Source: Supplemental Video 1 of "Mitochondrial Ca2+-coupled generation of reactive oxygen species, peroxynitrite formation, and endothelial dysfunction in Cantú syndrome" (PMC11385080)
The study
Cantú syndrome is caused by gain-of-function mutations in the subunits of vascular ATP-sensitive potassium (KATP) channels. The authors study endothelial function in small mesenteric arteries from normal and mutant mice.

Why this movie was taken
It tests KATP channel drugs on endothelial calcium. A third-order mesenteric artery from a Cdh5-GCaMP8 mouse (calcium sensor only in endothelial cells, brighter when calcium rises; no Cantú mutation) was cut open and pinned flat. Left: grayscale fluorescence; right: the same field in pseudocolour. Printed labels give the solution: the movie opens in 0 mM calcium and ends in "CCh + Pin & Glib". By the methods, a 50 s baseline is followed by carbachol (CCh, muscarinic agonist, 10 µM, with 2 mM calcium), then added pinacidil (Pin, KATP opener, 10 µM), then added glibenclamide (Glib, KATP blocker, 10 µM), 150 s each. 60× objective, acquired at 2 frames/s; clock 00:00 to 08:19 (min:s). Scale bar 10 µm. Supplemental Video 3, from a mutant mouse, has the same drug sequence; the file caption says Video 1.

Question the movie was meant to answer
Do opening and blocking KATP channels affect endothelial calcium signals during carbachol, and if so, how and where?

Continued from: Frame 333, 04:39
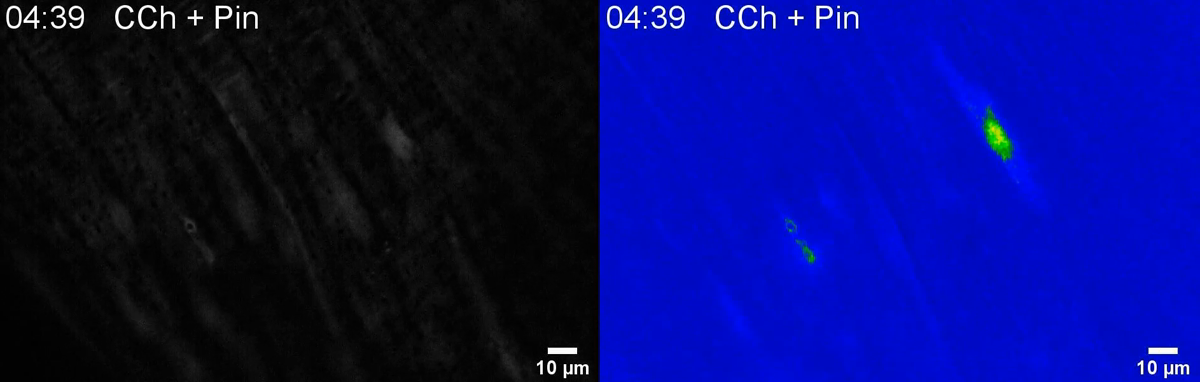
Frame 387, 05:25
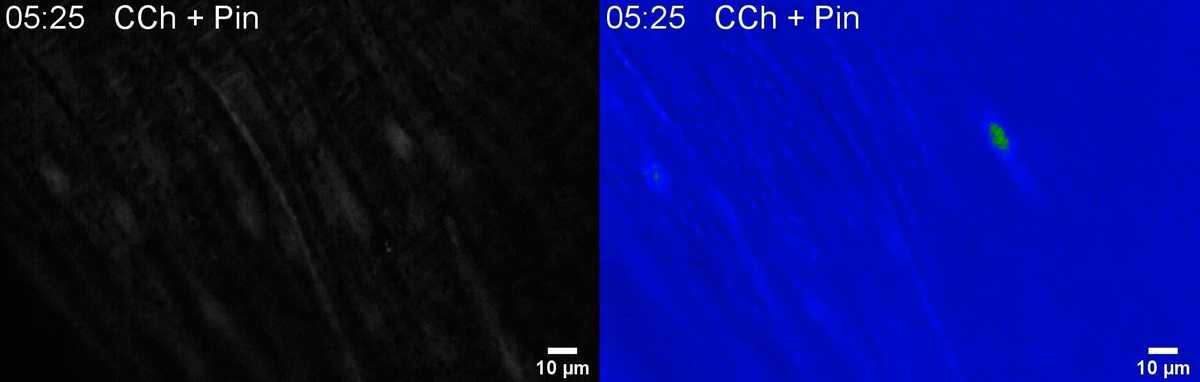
The first cell's raised calcium finally lapses with pinacidil still present. Its core holds to about 04:54, drops close to reference by 05:00, rebounds fully at 05:04 as a slender end fills, and is back near reference by 05:10; it then refires through 05:25 with the opposite end faintly raised. The raised floor is therefore temporary, lasting about 105 s, so KATP opening, if it occurs, does not enforce constant calcium entry here. Store release outpacing reuptake, then falling behind it, fits better. The core may look strongest simply because the cell is thickest around its nucleus.

The side neighbour rises weakly near 05:01 and again near 05:07, each time while the first cell's core is low or falling, and is low at its 05:04 peak. The two may be exchanging a signal, though two weak cycles are little evidence.

Elsewhere, the distant cell that fired at 04:35 fires again along its body at 05:10 to 05:15, a thin cell or cell end follows at 05:15 to 05:20, and a compact patch nearby peaks at 05:24. The ring-tipped streak stays absent.

Active area falls several-fold from 04:22 to 04:35, so that burst was not sustained. Linear relief spreading through the map by 05:25 is probably focus drift.

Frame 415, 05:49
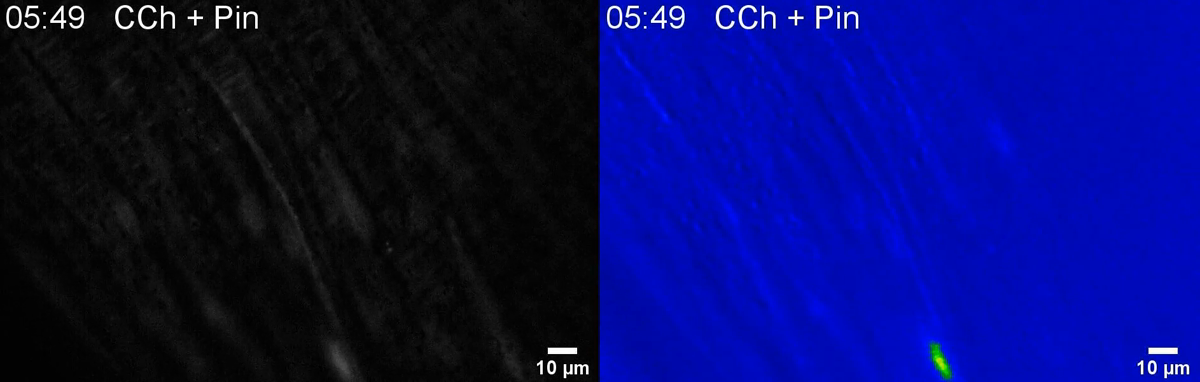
One endothelial cell now produces a strong repeated calcium signal, the largest in the pinacidil period, as the first cell's activity subsides. It lies where a short body fired at 02:50 and may be the same cell. Its body starts at 05:27 and is fully raised by 05:28; the rise then runs down an end-to-end strand and fills a second cell body about 45 µm away, which peaks near 05:30. Together they span nearly 90 µm. The strand clears first, the second body by about 05:33 and the first by 05:36. A delay of about 2 to 3 s fits regenerative cell-to-cell recruitment. At 05:38 to 05:42 only the first body refires, stopping sharply where the strand began. Refilled stores and renewed IP3-driven release, with calcium entry helping, could produce this repeat about 12 s apart. The partner may be refractory, or receive too weak a signal.

A small point on the cell's flank brightens with both rises but never alone, so it gives no evidence of separate projection signalling.

The first cell fades by 05:37 and stays low. At 05:44 a different cell at the field edge lights up and stays high to 05:49, probably independently. Pinacidil still accompanies asynchronous firing, not a shared rise; any shared voltage change does not decide which cell fires.

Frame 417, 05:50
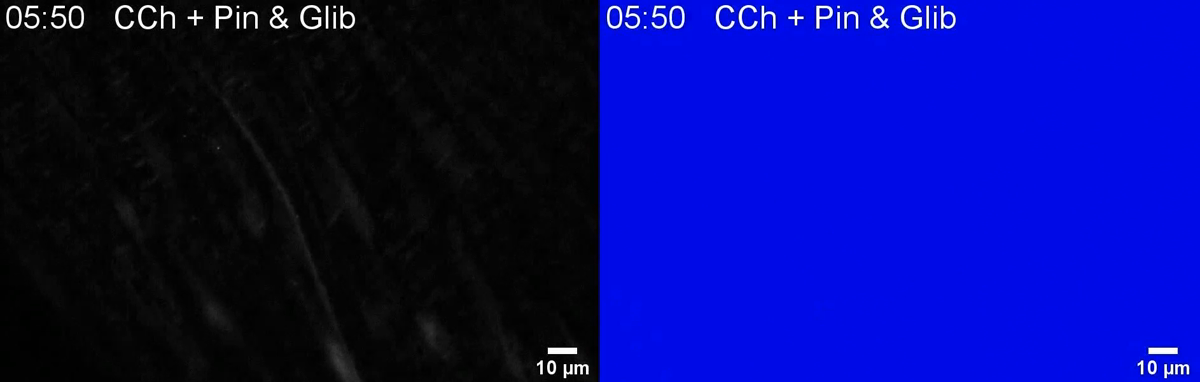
The endothelium enters the glibenclamide period with no drug effect yet readable. For the first frame under the new label, the edge cell is as bright as before and its neighbours are unchanged, so the label slightly precedes the new recording. At 05:50 the change map goes flat over the whole sheet while the GCaMP8 image still shows the edge cell bright. Its calcium therefore need not have fallen; it has probably become part of the new reference.

A compact body beside the tapered cell is now clearly bright, though it was dim at 05:49. It may have been caught in a carbachol-driven transient, but the tapered cell and lamina texture have faded and the tissue has shifted slightly, so focus could explain it too.

Cells already raised at the reference would later appear as decreases when they recover, which must not be mistaken for inhibition. If KATP channels are open, blocking them should reverse any pinacidil hyperpolarization and reduce the drive for calcium entry; later transients must test this.

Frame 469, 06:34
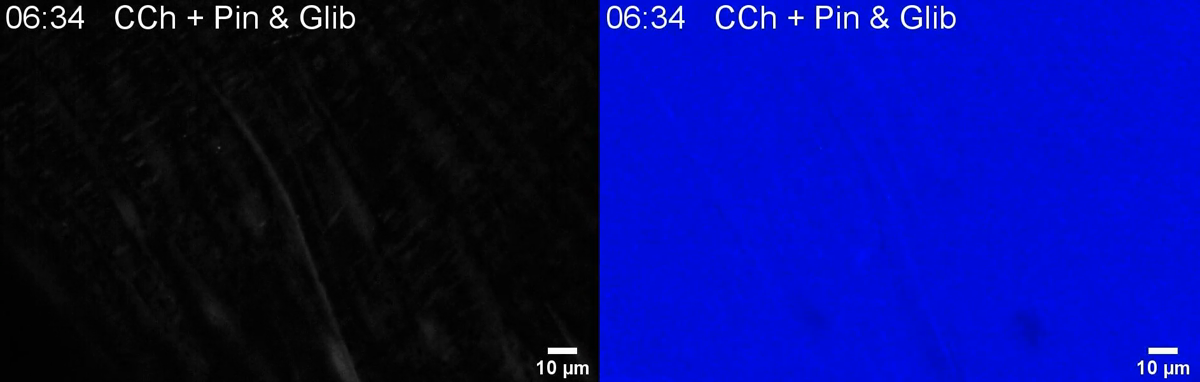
The endothelium is much quieter after glibenclamide, but not silenced. Only one clear event occurs: from 06:13 to 06:20 the compact body beside the tapered cell rises, peaking near 06:16, with a weaker rise in a second body about 20 µm further along the vessel axis. By 06:22 the compact body has dropped below its reference. This fits IP3-driven store release and fast clearance, so carbachol signalling still works with KATP channels presumably blocked. It also shows the body is a responsive endothelial cell, though focus may have contributed to its brightness at 05:50.

That cell and another body stay below reference to 06:34. Both were bright at the new reference, so recovery from raised calcium is likely, with drift or bleaching possible; it is not evidence of inhibition. The field-edge cell that lit up at 05:44 instead stays bright in the GCaMP8 image throughout. It may be holding its calcium up, invisibly to the map, or simply lie in better focus.

A sharp, thin line at the field edge brightens at about 06:10, then lingers faintly; it could be a cell edge or loose fibre.

Losing a hyperpolarization-driven calcium entry would explain the sharp fall in firing from the last 20 s of pinacidil. But activity had also lapsed for a while within pinacidil, so receptor desensitization, store rundown or time alone remain possible.

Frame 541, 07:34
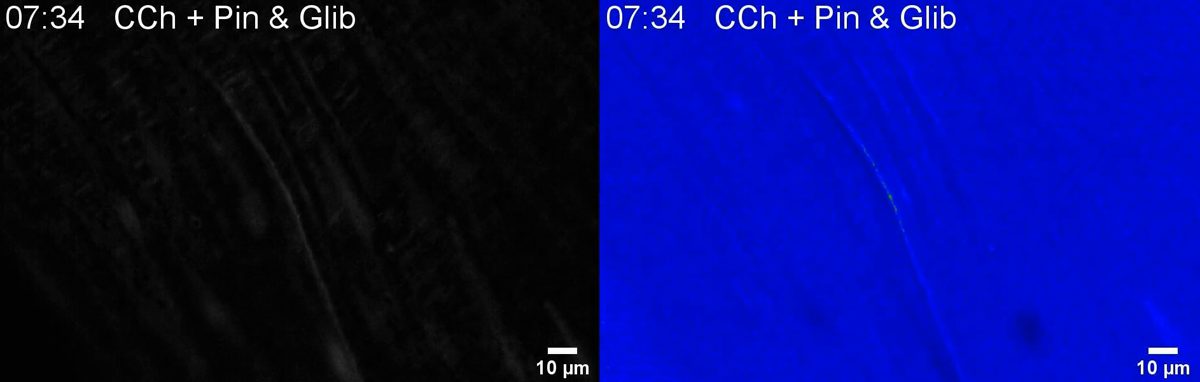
The endothelium stays mostly quiet in glibenclamide, yet one cell can still mount a large, whole-cell calcium transient. A tapered cell roughly 40 µm long, beside the long bright strand, begins to rise at about 06:59, is raised through its entire visible body by 07:03 in both GCaMP8 and the change map, and is back by about 07:10. It is the cell that fired twice late in pinacidil, and its peak relative to reference is comparable. This fits carbachol-driven IP3 release, perhaps with calcium entry, followed by rapid reuptake and extrusion. If glibenclamide has blocked KATP channels, they are not required for a strong response in this cell. As in its second pinacidil firing, the end-to-end partner does not follow, and no other neighbour rises.

The sharp line near the scale bar brightens again at 06:44, then fades and blurs. The long strand rises slowly to 07:34 with parallel light-dark relief but no matching GCaMP8 brightening, so drift is likelier than sustained calcium.

Sparse firing after glibenclamide therefore reflects fewer recruited cells more than lost capacity; KATP block, desensitization and elapsed time remain inseparable.

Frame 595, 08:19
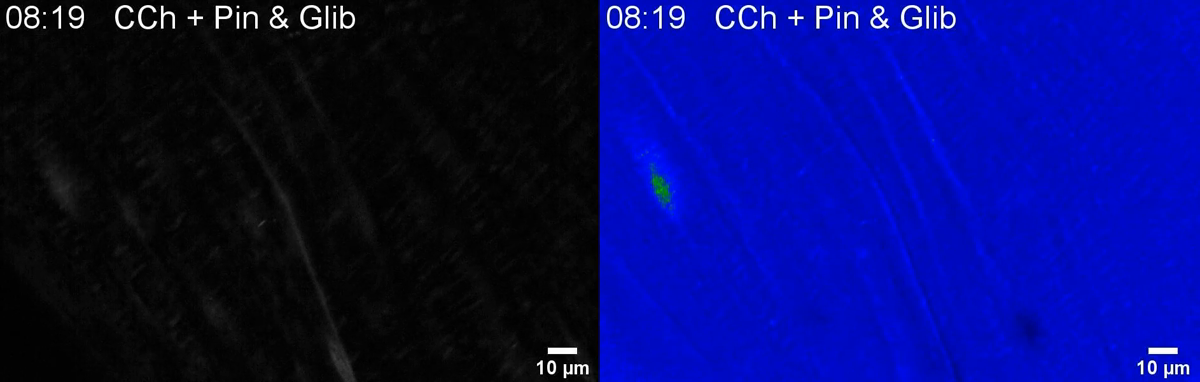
One endothelial cell fires as the recording ends, so the sheet can still signal nearly two and a half minutes into glibenclamide. This spindle-shaped body near the field edge is at reference through 08:12, begins to rise at 08:13, peaks near 08:15 to 08:16 and has begun to weaken by 08:19, in both GCaMP8 and the change map. Neighbouring cells do not rise with it. IP3-driven store release under continuing carbachol, perhaps with calcium entry, could produce this; full recovery is not seen.

The long strand's rise vanishes from the map by 07:41 while parallel relief appears across the tissue, supporting drift rather than sustained calcium.

Across the movie, carbachol, pinacidil and glibenclamide all accompany local whole-cell transients, with no sheet-wide switch and no clear projection signalling. What changes is how much fires: the average area raised at once is about 40 µm² under carbachol, 240 with pinacidil (170 without the long-plateau cell) and 20 with glibenclamide. That order is the one expected if KATP opening supports calcium entry and block removes it. It is not proof: firing was growing before pinacidil, it waned for a time within pinacidil, each segment resets the map's reference, and one vessel has no time control.

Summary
Carbachol acts on endothelial muscarinic receptors to make IP3, which empties the endoplasmic reticulum; calcium entry supports signalling, and pumps clear it. Without bath calcium or agonist (00:00-00:49), the endothelium showed no clear transients. Carbachol with restored calcium produced weak single-cell rises (01:16-01:36), a whole-cell transient at 02:06, a weak pair at 02:20 and asynchronous firing from 02:38, ending with a spread along neighbouring cells at 03:05-03:08. Early in pinacidil (03:23-03:27) a stronger spread ran through the same group. The neighbours recovered by 03:33, but the first cell, which had fired only briefly before, stayed raised with fluctuations until about 05:10. Local groups fired at 04:17-04:38, a lull followed, and a strong two-cell spread came at 05:27-05:33. After the switch at 05:50, cells fired rarely, at 06:16, 07:03 and 08:15. Because each segment has a new reference and focus drifts, lasting changes in resting calcium are hard to judge.

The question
In this vessel activity was clearly greatest with pinacidil. The average area raised at once was about 40 µm² under carbachol, 240 with pinacidil (170 without the long-plateau cell) and 20 with glibenclamide. More cells fired, and one switched from brief transients to a long plateau. That order fits KATP opening hyperpolarizing the endothelium and aiding calcium entry, with block reversing it. It does not prove this: firing was already increasing before pinacidil and lapsed for a time within it. One cell fired with similar size late in pinacidil and at 07:03, so block leaves capacity intact. Signals filled whole cell bodies in local groups, without clear projection signalling. The study's companion movies agree in direction: without carbachol, pinacidil evoked little in calcium-free bath and bright cells once calcium returned; in the mutant vessel activity peaked late in pinacidil and faded after glibenclamide. Replicate vessels and time controls are needed.

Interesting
First, spreads at 03:05, 03:23 and 05:27 crossed 30-50 µm in about 3 s without weakening much, so each cell may renew store release. I am fairly confident of the sequence, less of the route: gap junctions are the classical answer, but a study of resistance arteries found receptor activation of the next cell instead (PMC12243451). Uncaging IP3 in one cell, with gap junctions, Gq signalling or IP3 receptors blocked, would test it.

Second, one cell kept its calcium raised for over 100 s with pinacidil while neighbours recovered, though its three earlier transients lasted 4-6 s. It may have unusual entry channels or slow clearance, or be damaged; confidence is moderate. Removing bath calcium mid-plateau, blocking TRPV4 and checking a viability dye would separate these.

Third, a few cells fire again and again: one at 05:28, 05:40 and 07:03, and one near the field edge probably at 05:24 and 08:15, while many stay dark. Some cells may be especially carbachol-sensitive, as in rat carotid endothelium, where sensitive clusters carry more M3 receptor (PMC4836367), or simply carry more sensor or lie in focus. Confidence is moderate for the first cell, lower for the second. Repeated carbachol doses, followed by ionomycin and muscarinic receptor mapping in the same cells, would test this.

